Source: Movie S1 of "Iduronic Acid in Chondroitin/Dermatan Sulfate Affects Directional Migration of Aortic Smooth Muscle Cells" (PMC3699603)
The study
The authors culture smooth muscle cells from the aortas of wild-type mice and of mice lacking DS-epi1, an enzyme that makes iduronic acid in the chondroitin/dermatan sulfate chains of proteoglycans. They compare the two genotypes in shape, adhesion, cytoskeleton and migration.

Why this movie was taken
It is the wild-type control of a scratch wound assay; a separate movie shows the DS-epi1−/− cells. Cells were grown in a chamber slide, kept in low serum (0.1%), scratched with a pipette tip, and filmed at 37°C and 5% CO2 on an inverted microscope so that individual cells could be tracked. Single panel, greyscale transmitted-light view with no fluorescent marker described for it. The scratched area is toward the bottom of the panel. One image every 10 min, for 15 h after the scratch. No clock or scale bar is visible in the frames supplied.

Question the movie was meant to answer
How do individual wild-type cells move after the scratch, in what directions and how far, and what happens to the scratched area?

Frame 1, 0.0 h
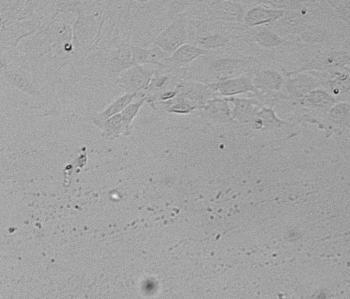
These are aortic smooth muscle cells from wild-type mice, which in culture spread flat and crawl much as fibroblasts do. Actin polymerisation pushes a lamellipodium forward, integrins grip the matrix, and actomyosin contraction pulls the rear along. The cells also secrete proteoglycans whose chondroitin/dermatan sulfate chains contain iduronic acid made by DS-epi1; this flexible sugar alters how the chains bind growth factors and matrix proteins, so it could influence adhesion and direction. The scratch removes neighbours and contact inhibition from one side of the sheet, while 0.1% serum should limit division, so any closure should come mainly from migration. This control sets the normal behaviour against which the mutant will be judged.

At the start, the cells form a thin, ragged sheet bordering a wound with no recognisable intact cells. Rows of small particles on the bare surface are probably remnants of cells torn off by the tip. Most cells behind the edge are so flat that they give little contrast, whereas a few at the margin have thick, sharply contrasted borders, probably because they recoiled when neighbours were ripped away. Two elongated cells already extend obliquely into the gap, but one frame cannot show whether they are advancing or were left that way by the scratch.

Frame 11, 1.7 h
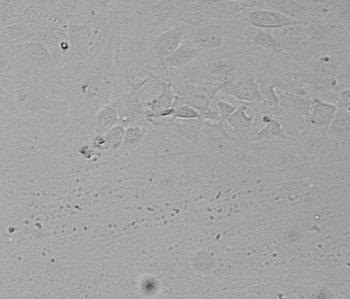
The marginal cells are moving from recoil into active, polarised crawling, though unevenly and with only modest advance. The oblique group now resolves into at least three cells rather than the two I described. They stay flat with no mitotic rounding, so the third was probably overlapped by its neighbours rather than newly born. Over the first hour the two leading cells draw in the long tails that pointed back to the sheet, and their bodies shift into the gap, as expected if rear adhesions release and actomyosin contracts.

The debris clump ahead of them holds still until about 0.8 h. A piece of it then jumps nearly a cell length along the wound in 10 minutes, jumps again toward the sheet, and comes to rest beside the front cell. Jumps that large, the first not even directed at the cell, suggest a loose piece rolling or drifting until it lodged, rather than a lamellipodium dragging it in.

Farther along the margin, cells repeatedly change outline and push the edge slightly forward. The rows of remnants deeper in the wound are undisturbed, so closure has barely begun.

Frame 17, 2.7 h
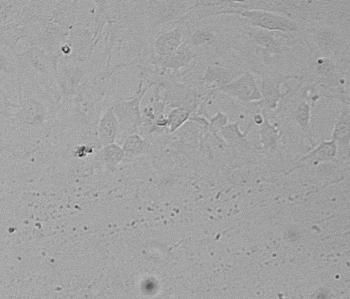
Wild-type cells are now crossing the old margin in earnest, but each at its own pace. The fastest lies at the far end of the margin from the oblique group. It changes shape almost in place until about 2.2 h, then moves roughly a body length into the gap within about 20 minutes. By 2.7 h it points a long, tapered process obliquely into the wound. Such a pause and surge probably means that rear adhesions gave way after traction had built up at the front.

The three oblique cells advance more steadily and turn more directly toward the wound. The front two remain touching, so loss of neighbours on one side may be biasing their direction. Cells in the middle of the margin mostly reshape and gain little ground.

The debris pieces merge by about 2.5 h while the front cell moves past, leaving them beside it. Nothing holds them to that cell, which fits loose material better than cargo drawn in by a lamellipodium. The remnants deeper in the wound remain in place, still ahead of the visible cell bodies.

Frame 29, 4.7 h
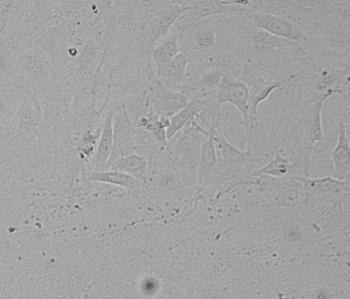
The cells are advancing as loosely connected individuals rather than as a sheet. The middle of the margin now joins in: one cell carries an attached particle about a body length or more into the gap, fastest between 3.3 and 3.7 h. Neighbouring cells lengthen and stay linked by thin strands, with smoothly concave borders framing bare spaces behind the front. Such arcs suggest contractile tension between a few adhesion sites.

Direction is not fixed either. The front cell of the oblique group moves forward, then by 4.0 h has stretched parallel to the wound, as has the leading process of the fast far-end cell. Polarity may have reoriented under competing protrusions, or the remnants just ahead may guide them. The second oblique cell shrinks around 3.0 h, then respreads and follows, while the third becomes a spindle with a tapering rear.

The debris spreads out around 3.0 h and shifts back beside this third cell, so it may now rest on a lamella too thin to see, though nothing shows the contact directly. The remnant rows remain largely in place.

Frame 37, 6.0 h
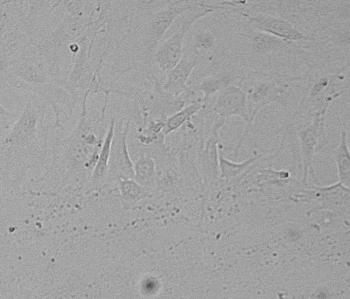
The cell bodies advance somewhat more slowly and keep switching between contraction and respreading, while thin lamellae keep the front itself moving. The front oblique cell gives up its stretch parallel to the wound: from about 5.2 h its outer end retracts, and by 6.0 h it is a compact polygon slightly farther in, at the first remnants. This fits one competing protrusion losing adhesion.

The second cell contracts around 5.3 h, then respreads with its nucleus visible. A thin curved line runs back toward the sheet from it; this is either a trailing tail or the border of a flat cell too thin to see. The third narrows almost in place. Behind them, a contracted spindle flattens by 5.2 h, while the middle cell carrying the particle spreads so thin that only the particle stands out, which barely moves until about 5.8 h.

At the far end, one cell pushes its body woundward, and faint outlines now lie about half a cell length beyond the sharp, arched border. These are probably thin lamellae, so visible cell bodies underestimate the front. Much of the gap remains open.

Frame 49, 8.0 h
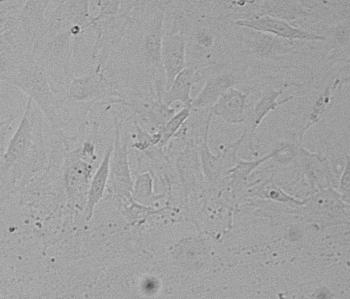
Wild-type cells continue their advance and are now crawling over the nearest remnant rows. The third oblique cell draws its sheet-facing tip woundward from about 6.2 h, by nearly half its length, then shortens and broadens around 7.3 h, pushes a pointed tip into the wound and gains roughly half a body length: rear release followed by renewed protrusion. The front cell edges forward as a polygon until about 7.3 h, then branches and stretches along the remnants again. That keeps guidance by the deposit possible.

Some remnants nearest these cells fade from about 7 h, when faint outlines appear among them, but most stay exactly where they were. The cells are mostly passing over or covering the particles. By 8.0 h another faint outline lies beyond the central row, perhaps the true front.

The particle-bearing cell contracts at 6.3–6.7 h, then respreads as a spindle; its particle travels about half a cell length woundward and somewhat sideways. Behind it, one cell extends an arm away from the wound, so direction remains individual. At the far end, the sharp arched border fades as cells flatten, suggesting local tension has eased.

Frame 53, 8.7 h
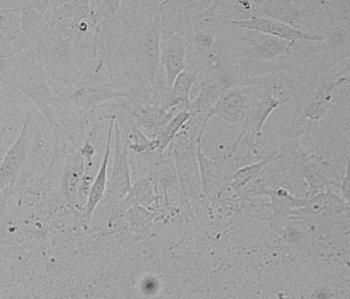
The wild-type cells spend this interval remodelling their processes more than moving their bodies. The third oblique cell keeps its front tip almost in place, but between about 8.2 and 8.5 h its sheet-facing process lengthens by nearly half a body length, narrow and straight beside the border of a flat neighbour. It ends almost exactly where this cell's tail ended before the tail was drawn in after 6.2 h. It may have re-extended along its old track, or thickened a residual strand too thin to see, so it need not mean that polarity has reversed.

The front cell gives up its branched stretch along the remnants and flattens into fainter outlines. The particle-bearing cell thins again, its particle shifting mostly sideways. Behind it, the arm pointing away from the wound shortens, and two cells farther back pull in their long processes, probably as weak adhesions yield to contraction.

The faint outline I called a possible true front vanished within 10 minutes, so it was more likely drifting, out-of-focus material. Much of the scratch remains open.

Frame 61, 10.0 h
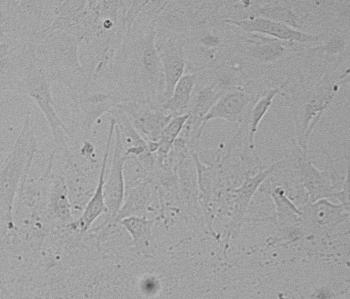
The wild-type cells have returned to pulling their bodies woundward. The third oblique cell shows it best: its thick body slides steadily into the gap from the start of this interval until about 9.7 h, its front broadens and forks from about 9.0 h, and the sheet-facing tip stays put, leaving a thinner tail. This looks like front traction drawing the cell body forward against a rear adhesion that has not released, so the process that reappeared toward the sheet now acts as a trailing anchor.

The debris beside it has divided. One clump stays behind near the sheet, while scattered granules gather around 9.5 h within a narrow oval outline and move woundward, so a thin cell is probably carrying these. Next to it, a cell at the first remnants sharpens and pushes a pointed front past them. A faint neighbour lengthens toward the remnants too.

Farther along, the particle-bearing cell contracts into a narrow bar and a sharp arched border re-forms at the far end, so the easing of tension there was temporary. The deeper wound remains open.

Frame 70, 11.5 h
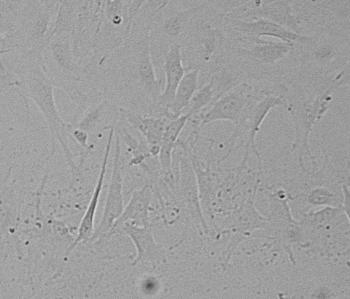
Wild-type cells are reaching farther with their fronts than they move their rears, and their long axes increasingly point into the wound. From about 10.7 h the third oblique cell pushes a pointed process past the first remnants; its sheet-facing tip slips only about a third as far, and the body narrows into a taut spindle. This supports the trailing anchor: front traction is stretching the cell faster than the rear lets go.

The granule-carrying cell at its front keeps moving woundward, contracts into a crescent by 11.0 h, then loses contrast, probably by respreading. The debris clump left nearer the sheet goes sheetward instead within 20 minutes; it is a separate piece, so it does not count against the carrier's steady migration.

The cell just past the remnants gains roughly half a body length by about 10.5 h, then curves into a concave edge with a woundward tip. In the centre, a spindle flattens into a broad, thin cell, and cells in the second row send thin processes toward the gap, so followers are joining in. The deeper scratch remains largely open.

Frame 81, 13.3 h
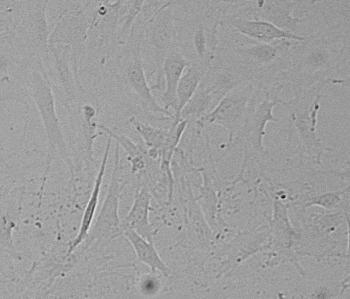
The wild-type front is still gaining ground cell by cell, and more than half of the cell borders and processes active in the wound now lie close to the woundward direction. The third oblique cell draws in its sheet-facing tail until about 12.8 h, by roughly a tenth of its length, and its thick body slides a little woundward, so the anchor yields partly. By 13.2 h thin strands from sheet-side neighbours meet that tip, and it moves back toward them and thins; renewed contact may be pulling on it.

The cell beyond the first remnants swings its tip obliquely woundward by 12.2 h, then holds it there while its body tightens into a distinct spindle, consistent with firm front adhesion followed by contraction. In the centre, a follower sends out a narrow woundward process by 12.7 h, and behind it several flat second-row cells converge like a fan on one point of the old margin. The particle-bearing cell broadens ahead of its nearly stationary particle.

Some central remnants shift or line up along a faint elongated outline, but most of the original deposit stays in place beneath the cells. The scratch remains incompletely filled.

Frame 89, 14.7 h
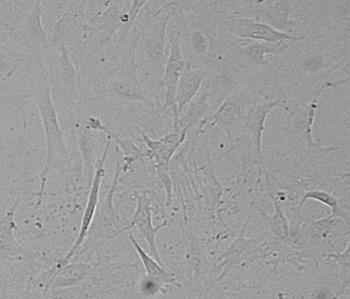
Wild-type cells are now working as leader and follower in the wound, still without forming a sheet. The cell beyond the first remnants narrows after about 14.0 h, shifts a fraction of its length woundward and splays its front into small branches, consistent with renewed protrusion while its rear contracts. Behind it, a flat polygonal neighbour becomes star-shaped and sends a new process woundward beside the leader, with others pointing sideways. Several protrusions are probably still competing for adhesion.

The third oblique cell extends its front modestly. Its sheet-facing tip stays put beside the neighbours' strands while the tail thins sharply behind the body from about 14.0 h, so the anchor has not fully released. A flat cell with a visible nucleus appears just beyond its tip.

At the far end, a cell contracts into a thick crescent by 14.5 h, and I see no division figure. Faint, spread cells now occupy ground that looked bare, but gaps remain: the visible scratch is loosely colonised, mainly by individual migration.

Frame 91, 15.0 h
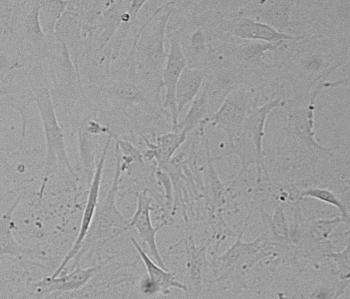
The wild-type cells end the recording still migrating, with some competing protrusions resolving in favour of the wound. The star-shaped follower loses contrast in the side process that points away from the long spindle, while the faint one toward the spindle persists and its woundward process lengthens slightly beside the leader, as expected if one adhesion axis is coming to dominate. The leader's body barely moves, but its front branch extends obliquely.

The third oblique cell advances its tip again, and the particle there travels woundward with it. The flat neighbour narrows and sharpens, probably contracting; a shared contact could help move the particle. The sheet-facing tip remains anchored among its neighbours' strands. A floating particle briefly exaggerated the step where tail meets body and is gone by 14.8 h, but the tail itself is still thin.

At the far end, the crescent straightens and extends obliquely woundward, so its contraction was temporary. Over 15 h, these cells have loosely colonised the visible scratch through stop-start, individually steered migration that increasingly points into the wound, with no division seen and gaps remaining.

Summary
Wild-type smooth muscle cells enter the scratch by crawling individually: a front protrudes and grips, actomyosin pulls the body, and the rear releases, each step out of phase with the neighbours'. Molecular steps are inferred, since nothing is labelled. At 0 h a ragged margin faces a cell-free gap holding particles. Recoiled marginal cells polarise by 1.7 h, and one far-end cell surges about a body length around 2.2–2.7 h. By 4.7 h the middle of the margin has joined in, with cells linked by thin strands around arched, probably tense, borders. Single cells pause and surge, but the front as a whole, including thin lamellae, advances almost steadily by about a quarter of a cell length per hour. Near the first remnants some cells stretch parallel to the wound (4.7, 8 h); most then pass over them. From about 8 h the active borders and processes turn increasingly into the wound. Between 8.7 and 15 h, one spindle grows about 45% longer because its front advances several times farther than its rear. By 15 h visible fronts are several body lengths beyond the original margin, loosely scattered, with gaps between them.

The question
The movie answers partly. Marginal cells move woundward on balance, but they pause, turn parallel to the wound, or briefly extend away from it. Alignment sharpens with time: about a quarter of the active outlines in the wound lie within 30° of the woundward axis at 4.7 h, and more than half by 12.7 h. The front advances roughly three to four cell lengths, to the panel's lower edge. Without a scale bar this cannot become micrometres, and low-contrast cells make some tracks uncertain. The visible scratch is colonised but not covered (11.5, 15.0 h). The opposite margin is out of view, so full closure cannot be judged. I saw no division, which supports migration. In the companion mutant movie cells also enter the gap, but from about 5 h roughly half of the outlines there run parallel to the scratch and only about a fifth woundward. With one field per genotype, this suggests DS-epi1 affects direction but cannot prove it.

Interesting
1. Rear anchoring may limit speed. The long spindle's rear slips woundward until 12.8 h, then goes partly back when neighbours' strands meet it, while its front gains far more ground by 15 h. I am confident of the stretch, less so of the cause; slow adhesion turnover or a hold by neighbours could explain it. Live paxillin imaging, with mild myosin or focal adhesion kinase inhibition, would test it.

2. Remnants may steer cells but are mostly not cleared. Fronts stretch along the particle rows around 4.7 and 8 h, yet about three quarters of the particles are still in place near the end, with cells above or around them. I am fairly sure of the persistence, but guidance could be coincidence. Staining the deposits for matrix and membrane, and comparing debris-free gaps made with a removable insert, would test it.

3. Net movement may fall with distance from the wound. A cell well behind the margin stays near one place from 4.7 to 15 h while still changing shape. This rests on few cells, so confidence is low to moderate. Crowding or missing directional cues could explain it. Nuclear tracking by starting distance, with an unscratched control, would test it.

